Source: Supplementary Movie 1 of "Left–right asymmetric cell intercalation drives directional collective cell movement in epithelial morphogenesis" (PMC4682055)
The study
The authors film the developing terminalia (rear end) of male Drosophila pupae and ask how epithelial cells behave as the organ takes shape, combining live imaging, gene knockdown, culture of excised tissue and computer simulation.

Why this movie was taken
It is the basic description of the process in the living pupa, with fluorescent markers and no knockdown or drug. Genotype: His2Av::mRFP/+; AbdB-GAL4 UAS-H2B::ECFP/+. Magenta (His2Av::mRFP) marks all nuclei; green (H2B::ECFP driven by AbdB-GAL4 LDN) marks nuclei of A8a, the anterior part of abdominal segment A8. A8 surrounds the innermost parts, the genitalia (A9) and analia (A10), and is itself surrounded by A7 epidermis. Single panel, ventral up, 20× objective, one image every 5 min; the printed clock runs from 00:00:00 to 13:20:00 (h:min:s). It counts from the start of filming; the pupal age at that point is not stated for this movie. Scale bar 100 µm.

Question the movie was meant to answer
How do the innermost parts and the surrounding A8a cells change in position and arrangement over time, if at all?

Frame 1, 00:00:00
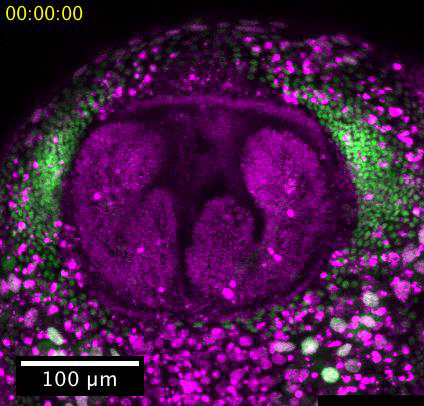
The male terminalia are a continuous epithelium made mostly by the genital disc: A10 (analia) and A9 (genitalia) at the centre, A8 as a ring around them, and A7 epidermis outside. In other work, the male genital plate turns a full 360° clockwise in the pupa, looping the sperm duct around the hindgut. A sheet that stays sealed cannot simply spin, so the surrounding cells must shear, exchange neighbours or move along. Labelling A8a nuclei lets the movie ask whether this ring stays put as a fixed collar, is dragged, or moves itself.

At the start of filming, the innermost parts form a nearly mirror-symmetric set of paired lobes, with a midline cleft opening toward the dorsal side. That cleft will serve as a pointer for orientation. A8a cells flank them as two dense fields of small H2B::ECFP nuclei, with sparser or dimmer nuclei ventrally and few dorsally. Between them and the lobes, a reporter-free rim probably includes posterior A8.

The large nuclei dorsolaterally, some ECFP-positive, are probably polyploid larval epidermal cells not yet replaced by adult cells; the smaller bright His2Av bodies among them may include haemocytes or dying-cell debris. One frame cannot show whether movement has begun.

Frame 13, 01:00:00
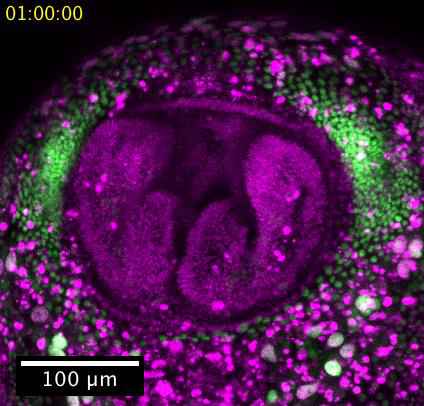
The innermost parts have probably begun to turn clockwise, but only by a few degrees. The dorsal end of the midline cleft and the lobe beside it swing toward the left, the right-hand lobes sink dorsally, and the ventral fold tilts in the same sense. Because these displacements run in different directions around the circle, they fit a turn better than simple drift, although the whole plate also settles slightly dorsally.

The two dense A8a fields stay at the flanks and do not visibly circulate with the lobes. The early slip is therefore probably taken up in the reporter-free rim between them, perhaps by posterior A8 cells shearing or exchanging neighbours; single rim cells cannot be followed here. Small ECFP-positive nuclei are now clearer ventrally and along the dorsolateral rim, which could mean A8a is spreading or that it has come into better focus.

The large, presumably larval nuclei merely jostle, so the outer epidermis shows no coherent rotation.

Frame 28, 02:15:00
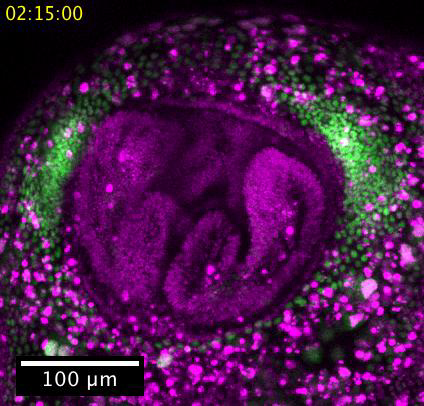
The innermost parts keep turning clockwise as a unit, and the turn is now clearer: the dorsal end of the cleft swings further left, the right lobe sinks dorsally, the left lobes edge ventrally, and the ventral fold tilts more. The plate gains only about 5° in 75 minutes, a pace little changed from the first hour, so the rotation is steady but still very slow. The A8a fields remain at the flanks and do not keep pace, so slip between them and the lobes still absorbs the turn, most likely in the reporter-free rim.

The outer epidermis is doing more than the jostling I described. Large, presumably larval nuclei dorsolaterally become irregular, lose ECFP relative to His2Av, or fade, leaving a dark patch with blurred nuclei. Elsewhere in the pupal abdomen, larval cells are extruded and engulfed by haemocytes (PMC13615693). That probably happens here, with mRFP outlasting ECFP during digestion, although nuclei sinking out of focus would also look dimmer.

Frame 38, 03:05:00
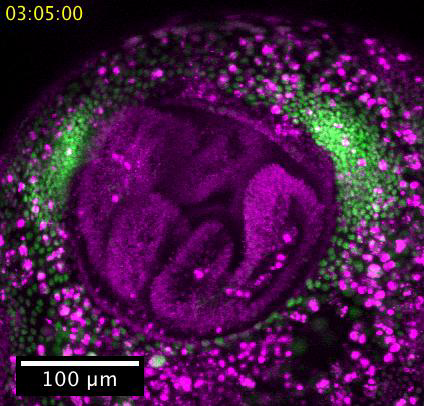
The innermost parts keep turning clockwise and are now picking up speed: the plate gains roughly 8° in 50 minutes, more than in the 75 minutes before. The dorsal paired lobe tilts further left as the right lobe sinks dorsally, with their relative arrangement largely kept. The A8a fields still flank the plate. The left one may edge ventrally, as a clockwise drag would require, but the right shows no matching dorsal shift, so A8a is not yet clearly moving.

Outside the ring, larval-cell clearance gains support. Of the large ECFP-positive nuclei dorsolaterally, one disappears within ten minutes and its neighbour shrinks while small, bright His2Av bodies crowd around it, as expected if haemocytes are engulfing dying cells. The nearby dark patch widens, perhaps where the epithelium lies out of focus. Small ECFP nuclei become clearer on the dorsolateral left, so adult A8a cells may be spreading there, though a focus shift could also reveal them.

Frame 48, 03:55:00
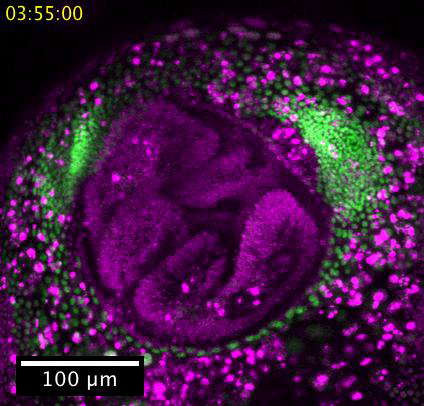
The innermost parts continue their clockwise turn, gaining perhaps another 10 to 15°: the right lobe sinks dorsally, the dorsal lobe swings further left, and the lobes mostly keep their arrangement. The turn is continuous, with no pause or reversal.

A8a is changing too. Its right field becomes more uniformly dense and bright toward its dorsal end, while the left narrows into a strip against the plate. Clockwise movement could explain the right side, but the left shows no continued ventral shift, which weakens my earlier hint of drag there. Local packing or a tilting epithelium could explain both changes, so circulation of A8a remains unproven.

Along the dorsal margin, small ECFP-positive nuclei still form the thin, nearly continuous chain that could already be made out faintly at about 01:00, only a few cells wide. A8a is thus probably a closed but uneven collar from early on, and what changes here is mainly how brightly the chain shows. His2Av-bright bodies gather in the ventral-right reporter-free rim, perhaps haemocytes or dying cells where slip occurs.

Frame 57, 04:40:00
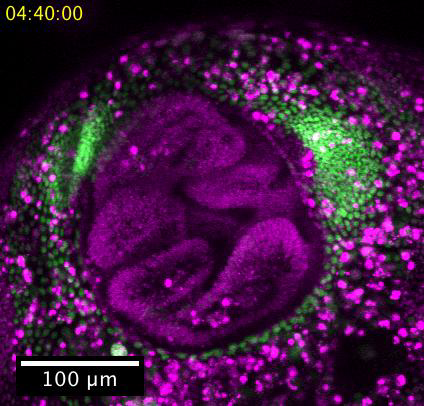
The A8a ring begins to circulate here, starting along its dorsal arc. Small ECFP nuclei of the dorsolateral-right chain slide clockwise along the plate from image to image, by roughly 6 to 9° over the interval, while the ventral cells and the two dense flank fields hardly travel. The innermost parts meanwhile gain another 15° or so: the right lobe swings dorsally and leans further over, the dorsal lobe moves left, and the ventral fold passes toward the right. The pace is faster than before. Most of the turn is therefore still slip between the plate and A8a.

A8a is also thickening dorsolaterally on the right. The chain of small ECFP nuclei, mostly one or two cells wide, becomes a band of two to three rows. Because the chain itself is moving clockwise, cells entering from the right field probably contribute, though division, rearrangement or tissue rising into focus could add to it.

Just outside this band, large, dim ECFP nuclei fade, and smaller His2Av bodies come to occupy part of that area. This fits adult A8a spreading as larval cells are cleared, though the two are only correlated here.

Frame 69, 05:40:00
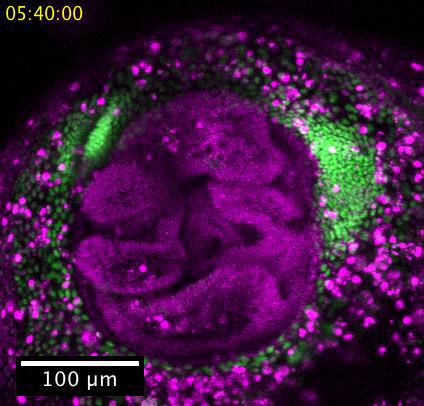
The A8a flanks have probably joined the clockwise movement, which weakens my earlier picture of fields that stay behind. The dense left strip shifts ventrally and inward and tilts over the plate, while the dense right field shifts dorsally, its leading end gradually advancing along the plate's edge. These opposite displacements fit circulation better than drift. The small nuclei of the dorsolateral chain ahead of the right field keep sliding clockwise too, by about 10°, so changes in packing alone do not explain the shift.

A8a lags: its two fields turn perhaps 5 to 10° while the innermost parts gain roughly 25°, slightly faster than before, the left lobes swinging ventrally and the right lobe dorsally. Slip therefore continues inside A8a, and a second zone must now shear, between A8a and the outer epidermis. In other work, the 360° turn is the sum of two nested half-turns of the anterior and posterior parts of A8, with cells exchanging neighbours in a left-right biased way (PMC5891590). This lag fits that scheme, but cannot tell whether A8a drives itself or is dragged.

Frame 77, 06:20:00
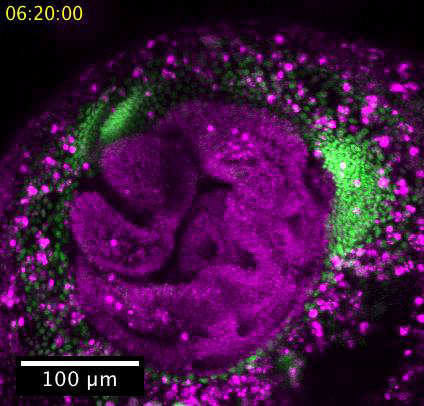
The innermost parts keep turning clockwise and probably speed up: the left lobes swing ventrally by roughly 25° in 40 minutes, about what took an hour before. They are not perfectly rigid, because a cleft widens between the two left lobes, suggesting the organ is also changing shape as it turns.

The A8a ring's own clockwise movement gains support. Its dense left strip slides ventrally and inward along the plate, against a slight dorsal drift of the whole organ, so drift cannot explain it. The right field shifts dorsally, though part of that is drift. A8a turns perhaps 10°, still lagging, so cells must keep slipping at both its inner and outer borders.

The left strip lies beside a dimmer parallel band of ECFP nuclei, perhaps because the epithelium folds there against the advancing lobe. This contact would allow dragging, but cannot show whether A8a also generates force. Dorsolaterally, the poorly visible area outside the ring widens, through either larval-cell loss or sinking tissue.

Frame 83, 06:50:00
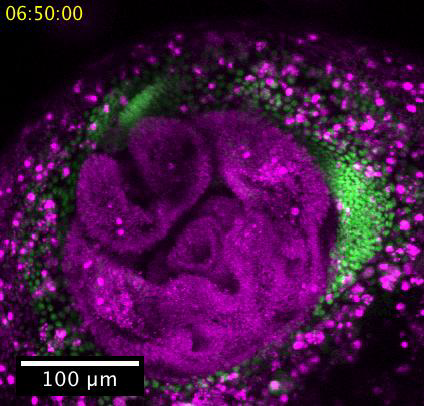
The plate keeps turning clockwise as a nearly coherent unit, gaining roughly 20 to 25° in 30 minutes, slightly faster than before. By my running estimates it is now well past a quarter turn. Both left lobes swing ventrally while the dark hollow at its right edge travels dorsally.

That hollow shows slip directly: it begins beside the ventral part of the dense A8a field and ends beside its middle, so the plate overtakes the A8a cells next to it. A8a still moves in the same direction, perhaps 8 to 10°. Its left strip again advances ventrally and inward, against a small dorsal drift of the organ, while the right field shifts dorsally by more than that drift. Two nested movements fit this better than a fixed collar, though whether A8a pulls or is pulled remains open.

The dim band outside the left strip becomes less distinct, and a round fold with a lumen sharpens centrally, perhaps the developing phallus. Both could partly reflect tissue tilting through the focal plane.

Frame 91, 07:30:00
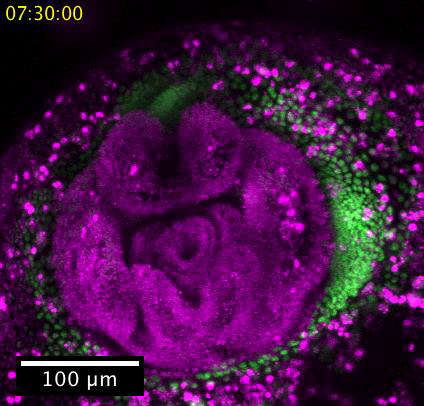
The innermost parts approach a half turn: the paired lobes swing clockwise to the ventral side, and the cleft between them, probably the original dorsal cleft, now opens almost ventrally. They gain another 25 to 28° in 40 minutes, without pause and at about the rate of the previous interval, so the earlier acceleration has probably levelled off.

A8a turns the same way at about half that rate, roughly 12 to 15°. Its left strip moves ventrally and rightward while the right field moves dorsally, so the two flanks circulate in opposite directions. Slip still occurs inside this ring: the hollow at the plate's right edge slides from beside the middle of the right field to near its dorsal, leading end.

Within the right field, ventral, trailing nuclei become more widely spaced while the leading end stays dense and tapers into the dorsal chain. A8a cells are probably rearranging or spreading as they move, although epithelial tilt could contribute, as in the dimming left strip. Whether A8a pulls remains open.

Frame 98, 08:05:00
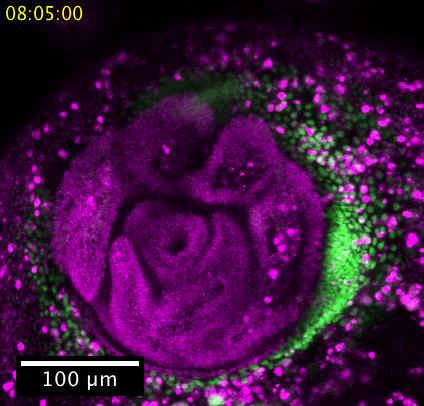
The A8a ring now shows its own circulation more directly. A recognisable patch of small ECFP-positive nuclei on the ventral right, with a cluster of His2Av-bright bodies beside it, advances clockwise around the plate step by step, by roughly 15° in 35 minutes. This supports bodily movement of the tissue, because changing focus or packing would not easily carry a whole patch along an arc. The left strip also slides rightward over the ventral side, and the right field's leading end extends further along the dorsal margin.

The innermost parts pass the half-turn mark, gaining about 20 to 25°: the original dorsal cleft swings through ventral and now points slightly right. A8a thus still lags, and slip continues inside it.

A8a does not move as a rigid ring. The patch closes on the dense field, whose trailing edge shifts less, so cells are probably repacking there, although epithelial tilt could move that apparent edge. His2Av-bright bodies, perhaps haemocytes, travel with the patch, but whether A8a generates the force remains open.

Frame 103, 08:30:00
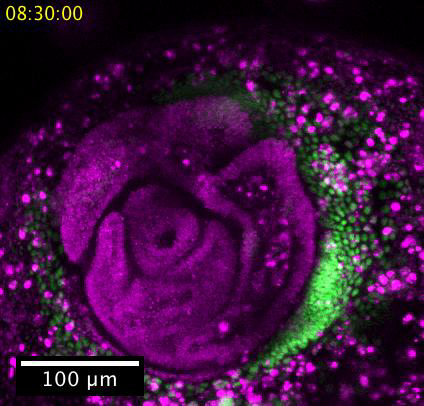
The innermost parts turn about another 15 to 20° clockwise, a slightly faster pace than before: the left lobe's tip swings ventrally and the lobe at the ventral right descends along the flank. The cleft between the ventral lobes narrows, so the organ deforms or tilts as it turns.

A8a follows at roughly 10 to 12°. The patch with His2Av-bright bodies and the dense field's trailing edge move dorsally together along the plate, so the closing I described earlier does not continue. Between them lies a stretch of larger, well-separated ECFP nuclei. These cells have probably flattened and spread, or rolled out of a steep fold into view, supplying surface as the dense, still-folded leading part advances.

Just outside, a cluster of His2Av bodies moves inward and slightly ventrally instead of following A8a. That supports shear at the outer border, although motile haemocytes would be imperfect landmarks for the epidermis. Neighbour exchange remains unresolved.

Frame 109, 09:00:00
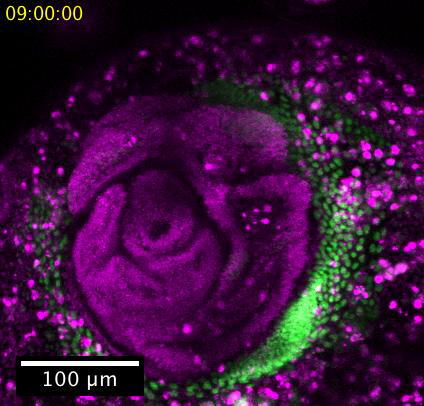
The innermost parts keep turning clockwise, gaining about 20° in 30 minutes: the left lobe's tip swings ventrally and the right lobe's ventral corner moves down the flank. The A8a ring has speeded up and is closing the gap. The patch with His2Av-bright bodies advances about 14°, so the plate slips past it by only a few degrees.

A8a is also changing along its length. The dense field's trailing edge retreats dorsally a little faster than the patch advances, by about 17°, and the stretch between them lengthens and fills with small, separate ECFP nuclei. Spreading or unfolding of the packed field from its trailing end, with some neighbour exchange, would probably do this, although tilt could contribute. The field's leading end meanwhile creeps further along the dorsal margin.

Outer slip is less clear-cut than I suggested: His2Av bodies beside the patch travel dorsally with it, while a more dorsal cluster barely moves. The outer tissue may be partly dragged, or haemocytes may be moving independently.

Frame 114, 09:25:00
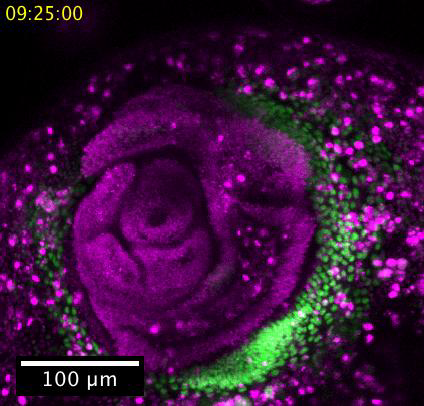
The A8a ring is now moving more as a body, about 13 to 14° clockwise, while the innermost parts gain roughly 16°; slip between them is small, and A8a lags less than before. The patch with His2Av-bright bodies, the dense field's trailing edge and a bright nucleus at that edge all advance dorsally together, and the field's leading end pushes further along the dorsal margin. The stretch between patch and field keeps roughly its length, so the lengthening I described last time has paused. Ventrally, A8a cells from the former left strip also travel rightward, as circulation of the whole ring requires.

Shear at the outer border gains support: a His2Av cluster farther out barely moves while adjacent A8a nuclei slide past it. Smaller bodies closer to the ring travel with A8a, perhaps haemocytes attached to it, so drag probably fades outward. The plate's right side, beside the narrowing cleft, swings further than the left lobe's tip, so the plate probably still deforms or tilts as it turns.

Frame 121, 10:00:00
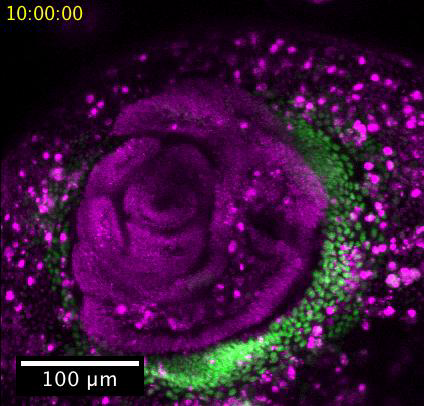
The A8a ring now keeps up with the innermost parts, both turning roughly 20° clockwise, so slip between them nearly vanishes. A8a holds the high speed it has had since about 08:30, while the plate's own pace eases a little. By my running estimates the plate is near three quarters of a turn. Its right side still swings further than its left, and the cleft there closes toward the rim, leaving a dark hollow, so the organ keeps deforming or tilting as it turns.

Across A8a, the ventral ECFP band, the patch with His2Av-bright bodies and the dense field's trailing edge all advance steadily around the same arc. The whole right side is therefore circulating, with only modest repacking between patch and field.

Shear now probably concentrates at A8a's outer border: a His2Av cluster just outside barely moves while A8a nuclei stream past it. Cells there must slide or exchange neighbours, though these frames do not resolve junctions. This near co-rotation fits two nested movements, but still cannot separate active A8a movement from drag.

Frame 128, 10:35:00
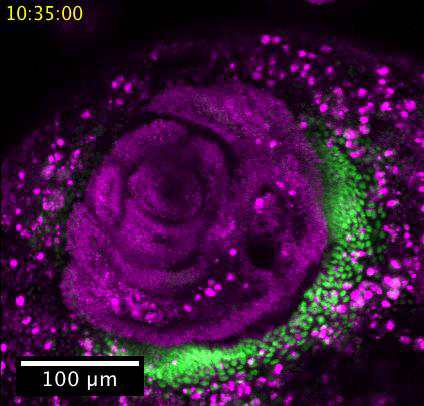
The A8a ring now turns almost in step with the innermost parts. The plate gains roughly 15 to 20°, slightly less than in the previous 35 minutes: its ventral lobe swings rightward, the dorsal-left corner climbs ventrally and the dark hollow sinks dorsally. The patch with His2Av-bright bodies and the dense field's trailing edge advance about 12 to 15°, while the packed ECFP band from the ventral right moves perhaps 20°. A8a's trailing cells are thus probably catching up with those ahead, which would locally repack the sheet, although tilt could exaggerate the band's advance.

The dense field's bright core also slides left along the dorsal margin, and ECFP-positive cells become clearer dorsolaterally on the left, as expected if its leading end is rounding that corner.

Outer shear is again clear. A pale His2Av cluster outside the ring barely moves while A8a streams past, and another gathers at A8a's edge about midway through and then stays there. These are probably haemocytes, which could be attached to slower outer tissue or clearing debris.

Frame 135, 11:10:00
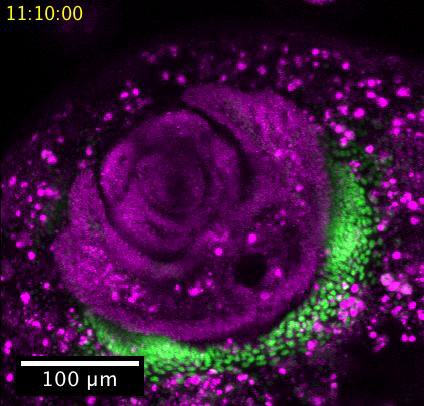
The innermost parts keep turning clockwise but are slowing: they gain about 15 to 17° in 35 minutes, a little less than in the last interval and clearly below the earlier peak. The ventral lobe's tip swings rightward, the left-hand notch climbs ventrally and the dark hollow sinks dorsally. The A8a ring follows by perhaps 12 to 14°: its packed right band slides dorsally, and the dense field along the dorsal margin advances left until its leading end rounds the dorsolateral corner and shows clearly there. The band moves no faster than the field ahead and the looser stretch between them does not shorten, so the catching-up I suggested last time does not continue.

Outside A8a, a pale His2Av cluster hardly moves while nuclei stream past it, so shear at that border persists.

Within the plate, a groove extends around the central round fold, which probably reflects genital morphogenesis continuing during rotation, although tilt through the focal plane could sharpen it.

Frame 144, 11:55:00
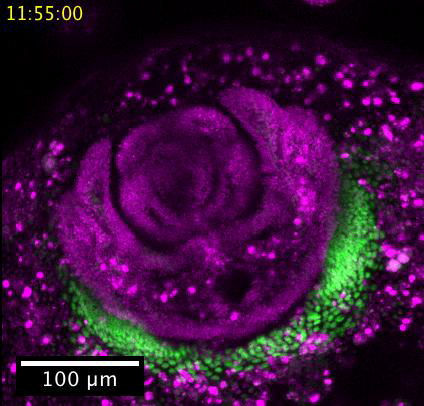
The innermost parts are probably slowing as they near a full turn. They gain roughly 15 to 18° clockwise in 45 minutes, steadily but more slowly than in the last interval. The ventral lobe and its left-hand partner now bracket the central round fold, with the dark hollow nearly dorsal. The plate's near-mirror axis is therefore perhaps 20° short of upright.

A8a keeps circulating, though not uniformly. Its leading dense field advances about 15 to 18°, matching the plate, and tapers up the left flank, while the dense right field's core follows by only about 10°. The ring is probably stretching a little around its arc through cell rearrangement or spreading, although epithelial tilt could exaggerate the difference.

At the outer border, the pale His2Av cluster shifts slightly ventrally as A8a nuclei pass dorsally, so shear persists. A second His2Av cluster overlaps A8a's outer cells and travels with them; if these are haemocytes, they are probably attached to, or carried by, the moving sheet.

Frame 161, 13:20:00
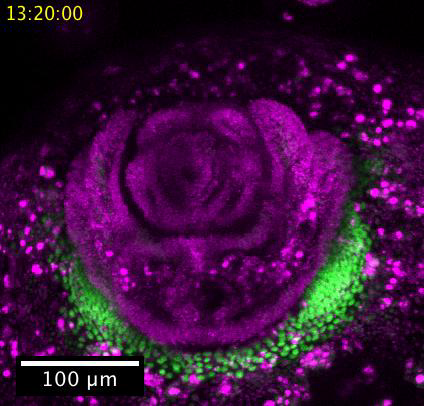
The innermost parts are probably close to completing their turn. They gain about 15 to 18° clockwise in 85 minutes, roughly half the previous pace, and their near-mirror axis is now within about 5° of upright, with the hollow close to dorsal. Because that axis began nearly upright, its return implies close to 350° of turning, although adding up the image-to-image turns gives only about 310 to 320°; the lobes reshaped on the way, so the total is uncertain by some 30°. The plate slows but does not clearly stop, so the movie does not show how rotation ends.

A8a moves on unevenly. Its leading cells climb the left flank by about 17°, in step with the plate, while its right field slides dorsally by only perhaps 5 to 10°, so the ring probably stretches further around its arc. By my running estimates A8a has turned about half a circle, so the original left and right fields have probably exchanged flanks. This fits the known scheme of two nested half-turns, although drive and drag remain inseparable here.

Outer shear persists: A8a nuclei slide past the pale His2Av cluster, which drifts inward. The second cluster now stays outside as A8a passes, weakening my idea that it was attached.

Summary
The male terminalia rotate as nested parts of a continuous epithelium. The innermost genitalia and analia (A9/A10) begin turning clockwise within the first hour, at only about 5° per hour, while the A8a fields stay near the flanks. The plate picks up speed from about 02:30, turns at roughly 40° per hour between 06:30 and 09:30, passes a half turn near 08:00, and then slows gradually to about 12° per hour. By 13:20 its near-mirror axis is almost upright again.

A8a starts to move at about 04:00–04:30 along its dorsal arc, and its dense fields follow by about 05:40, at first at roughly half the plate's rate or less. The original left field slides over the ventral side to the right flank, while the original right field passes along the dorsal margin to the left. A8a keeps accelerating until about 08:30, matches the plate by about 10:00, and ends about half a turn from its start.

Slip therefore lies mainly between plate and A8a early, and outside A8a later. Cells at these borders probably shear or exchange neighbours. Meanwhile, the genital lobes change shape, and large, presumably larval nuclei disappear outside the ring.

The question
The movie answers the positional part clearly. The innermost parts turn clockwise through most of a circle, between about 310° (summed from image to image) and 350° (from the return of their axis), and surrounding A8a turns the same way by about 165 to 195°. The frames at 00:00, 04:40, 07:30, 10:00 and 13:20 show this: A8a first lags, then its two dense fields exchange flanks. The sparse ventral stretch also ends dorsally. In other work, a 360° turn is built from two 180° turns, of anterior and posterior A8 (PMC5891590).

Arrangement is answered only partly. A8a changes in density and extent, but without membranes, neighbour exchange, spreading and tilt cannot be separated. Nor does the movie show whether A8a drives itself or is dragged, or how rotation finally stops. Other work attributes the movement to oblique, myosin-rich junctions and polarised cell intercalation in the surrounding epithelium (PMC5516087); this movie is compatible with that but does not test it.

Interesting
First, A8a starts visibly about three hours or more after the plate, then nearly co-rotates. Separate activation, or coupling that strengthens with time, could explain this. I am fairly confident of the lag, and fairly confident that the dorsal arc moves before the flanks, but not of the cause. Laser cuts at A8a's inner border, or blocking myosin in A8a alone, would test self-propulsion.

Second, A8a stays uneven, with packed fields joined by looser stretches that lengthen around 08:30–09:00. Packed or folded tissue may be a reserve that spreads during movement. I am moderately confident of the density change, but tilt could contribute. Three-dimensional imaging with a junction marker and division tracking would distinguish unfolding, spreading, neighbour exchange and proliferation.

Third, large, presumably larval nuclei vanish near A8a early on, mostly between 01:00 and 03:00 and so before A8a moves, with His2Av-bright bodies crowding one. Larval-cell removal might loosen the outer border for rotation. The loss is likely, the haemocyte role uncertain and the mechanical link speculative. A haemocyte marker, plus blocking or delaying larval-cell extrusion, could test them.

